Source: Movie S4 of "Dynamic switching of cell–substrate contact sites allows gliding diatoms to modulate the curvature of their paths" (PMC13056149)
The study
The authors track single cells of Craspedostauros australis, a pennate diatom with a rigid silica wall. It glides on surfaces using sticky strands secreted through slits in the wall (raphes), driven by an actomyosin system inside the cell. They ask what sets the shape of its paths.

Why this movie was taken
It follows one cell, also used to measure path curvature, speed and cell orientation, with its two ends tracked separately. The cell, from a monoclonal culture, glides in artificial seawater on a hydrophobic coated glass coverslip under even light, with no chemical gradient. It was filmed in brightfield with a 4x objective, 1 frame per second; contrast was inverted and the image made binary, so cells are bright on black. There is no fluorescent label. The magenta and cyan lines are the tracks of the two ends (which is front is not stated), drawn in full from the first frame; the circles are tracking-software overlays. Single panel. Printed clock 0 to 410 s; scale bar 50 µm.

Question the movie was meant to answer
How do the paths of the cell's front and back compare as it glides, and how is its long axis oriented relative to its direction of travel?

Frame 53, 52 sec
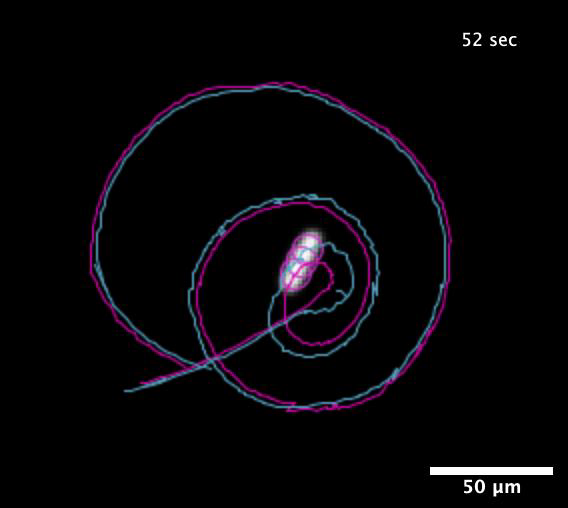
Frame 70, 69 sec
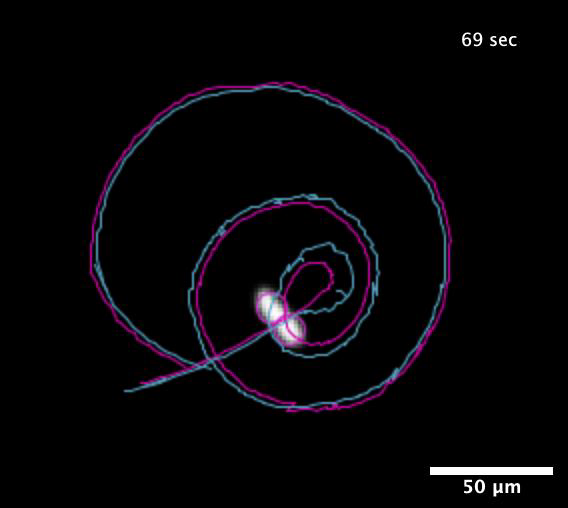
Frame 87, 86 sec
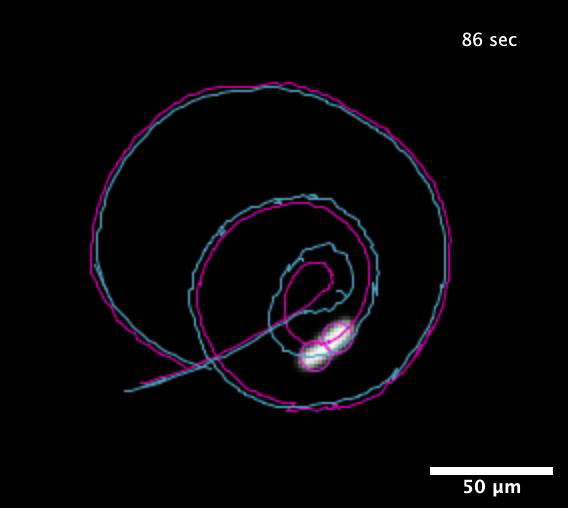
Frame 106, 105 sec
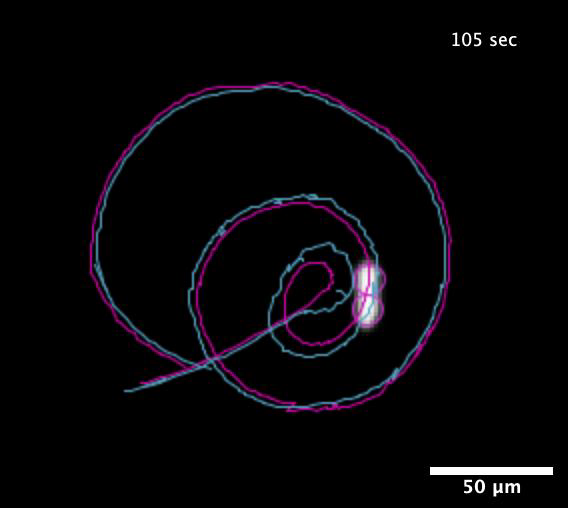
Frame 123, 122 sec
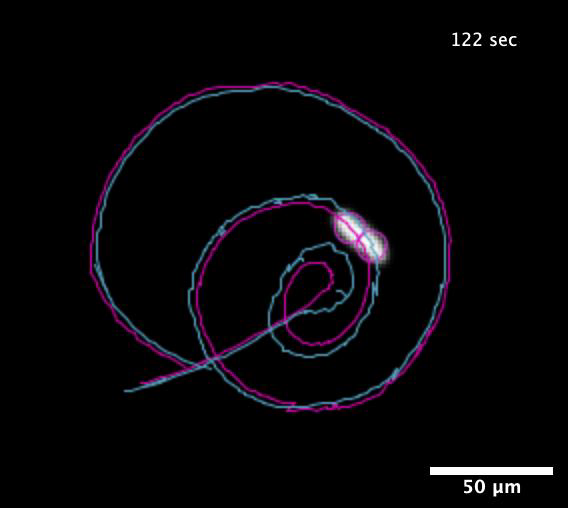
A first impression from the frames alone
The cell moves like a rear-steered vehicle: the front follows the body axis while the rear runs outside for over six minutes, which needs a sustained torque. Seen: on every arc the front advances nearly along the long axis and the rear takes the longer outer path. A passively towed rear would cut inside. Inference: the front acts as a non-skidding point, so the rear's path should follow from the front's path alone (front position minus one body length along the front's tangent). Drag on the skidding rear opposes the rotation, so something must supply torque continuously: an off-axis or curved raphe segment, a tilted or rolled valve, or rear traction with a sideways component. The notes describe the tilt but not this lasting torque requirement.

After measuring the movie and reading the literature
Diatom pivots about its front half when turning
A gliding diatom that spirals outward turns about a point in its front half, so its rear swings wide; the paper already describes this swing and explains it by traction on one end only.

The observation holds for the filmed cell. I measured the cell body itself in all 411 frames instead of the drawn tracks. The centre moves outward of the long axis in every window, by 45° just after the stop and by about 11-13° on the last loop, and a second rendering of the same recording (S3) agrees. The rear covers 1.73, 1.16 and 1.08 times the front's distance on successive stretches. The magenta and cyan labels exchange ends between 222 and 226 s, so the colours mislead on the last loop.

The proposed geometry is only partly right. The tip is not the non-skidding point: in the tight turn it moves 36° inward of the axis, and the reader's parameter-free test misses the rear by 15 µm, which meets the reader's own refuting condition. A point about 6.5 µm ahead of centre, half-way along the front half, with a constant angle of about 5.7°, explains 91% of the variance in sideways velocity, and simulations show that a fixed tip pivot would have been recognised. Late in the movie the position is loose, 4.3-8.0 µm.

Two of two other cells measured also turn about a point inside one half: S5 at 7.3-8.9 µm ahead of centre, and S7 at 9.4 µm, inside the half that interference contrast shows attached. Neither confirms that the point is constant; the S5 fits were unstable. S8 appears to hold on by the trailing end, as the paper says can happen, so a front pivot is not a rule.

The best explanation is the paper's own: traction through a short stretch of one raphe branch carries the rigid cell round. This was imaged in other cells and is inferred here. The source says the back spins around the leading apex, plots this cell's offset angle and solves torque balance. The lasting torque is formally needed but small by my drag estimate, a few piconewtons over a 4 µm patch, against up to 800 pN per cell quoted in the source. Rear adhesion could raise it; no force was measured.

What I did not find in print is the pivot's location and its apparent constancy. This rests on one cell, on a fit that assumes constancy, at 1.6 µm camera pixels. A hook-shaped raphe end or rear adhesion could look similar. Contact imaging with centre tracking in the same cell would decide it.

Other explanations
Probabilities overlap where stated.
1. Non-skidding front tip: about 5%. Against: path 13-36° off axis and rear misplaced by 5-15 µm in tight turns. For: fits the widest loop to 0.7 µm.
2. Active segment sliding along a curved raphe, so that pivot and tangent angle change with curvature (the paper's shifting-window idea): about 30%, as a version of the best explanation. For: SEM raphe shape (Fig 3). A constant-curvature hook would also hold the pivot at its base, so my fit does not exclude it. Against: implied pivot 6.4-6.9 µm throughout.
3. Front traction plus passive adhesion or drag at the rear: about 20%, overlapping. It could shift the pivot back from the tip. Untested.
4. Passively towed rear: about 2%. A freely hinged dragged rod runs inside (established mechanics); this one runs outside.
5. Tracking or overlay artefact: about 2%. Two renderings agree, although they come from the same recording; the printed colours do swap.
6. The 5.7° angle is a silhouette-axis bias, not a raphe tangent: about 50% for that term alone; S3 gives 4.6°.

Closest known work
PMC13056149 (source, opened): nearest. Same cell, same rear swing, same one-segment cause, torque balance in the model. Left as new: a number for where the pivot lies in this one cell, and its fit with constant position and angle.
PMC11962607 (passages opened): five benthic species; defines a Pivot state as rotation about an end, usually trailing, at half a body length, and treats gliding as along the long axis. Here the pivot lies ahead of centre and gliding has a sideways part.
PMC11420354 (passages opened): C. australis myosins can pull oppositely in leading and trailing halves; no pivot or torque.
PMC12884444 (search result only, a check, not opened): traction force in sporozoites.

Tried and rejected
Reading front and rear from the drawn colours: they swap.
Pivot-only fit: the pivot seems to move from about 7 to 14 µm as the spiral opens; adding a constant angle removes this. The two accounts use different numbers of parameters, so I claim neither a moving nor a proven fixed pivot.
Zero-parameter reconstruction from the tip: fails in tight turns.
S5 two-parameter fits: unstable; in its straight approach the ratio gives -4 µm, and after its reversal 0.8-1.8 µm, where it is poorly defined.
S7 frames 9-11, before the tight circling, give pivots 3.5-7.8 µm off axis and backward advance of the contact point; kept in the 31 steps.
S1: resolution too low.

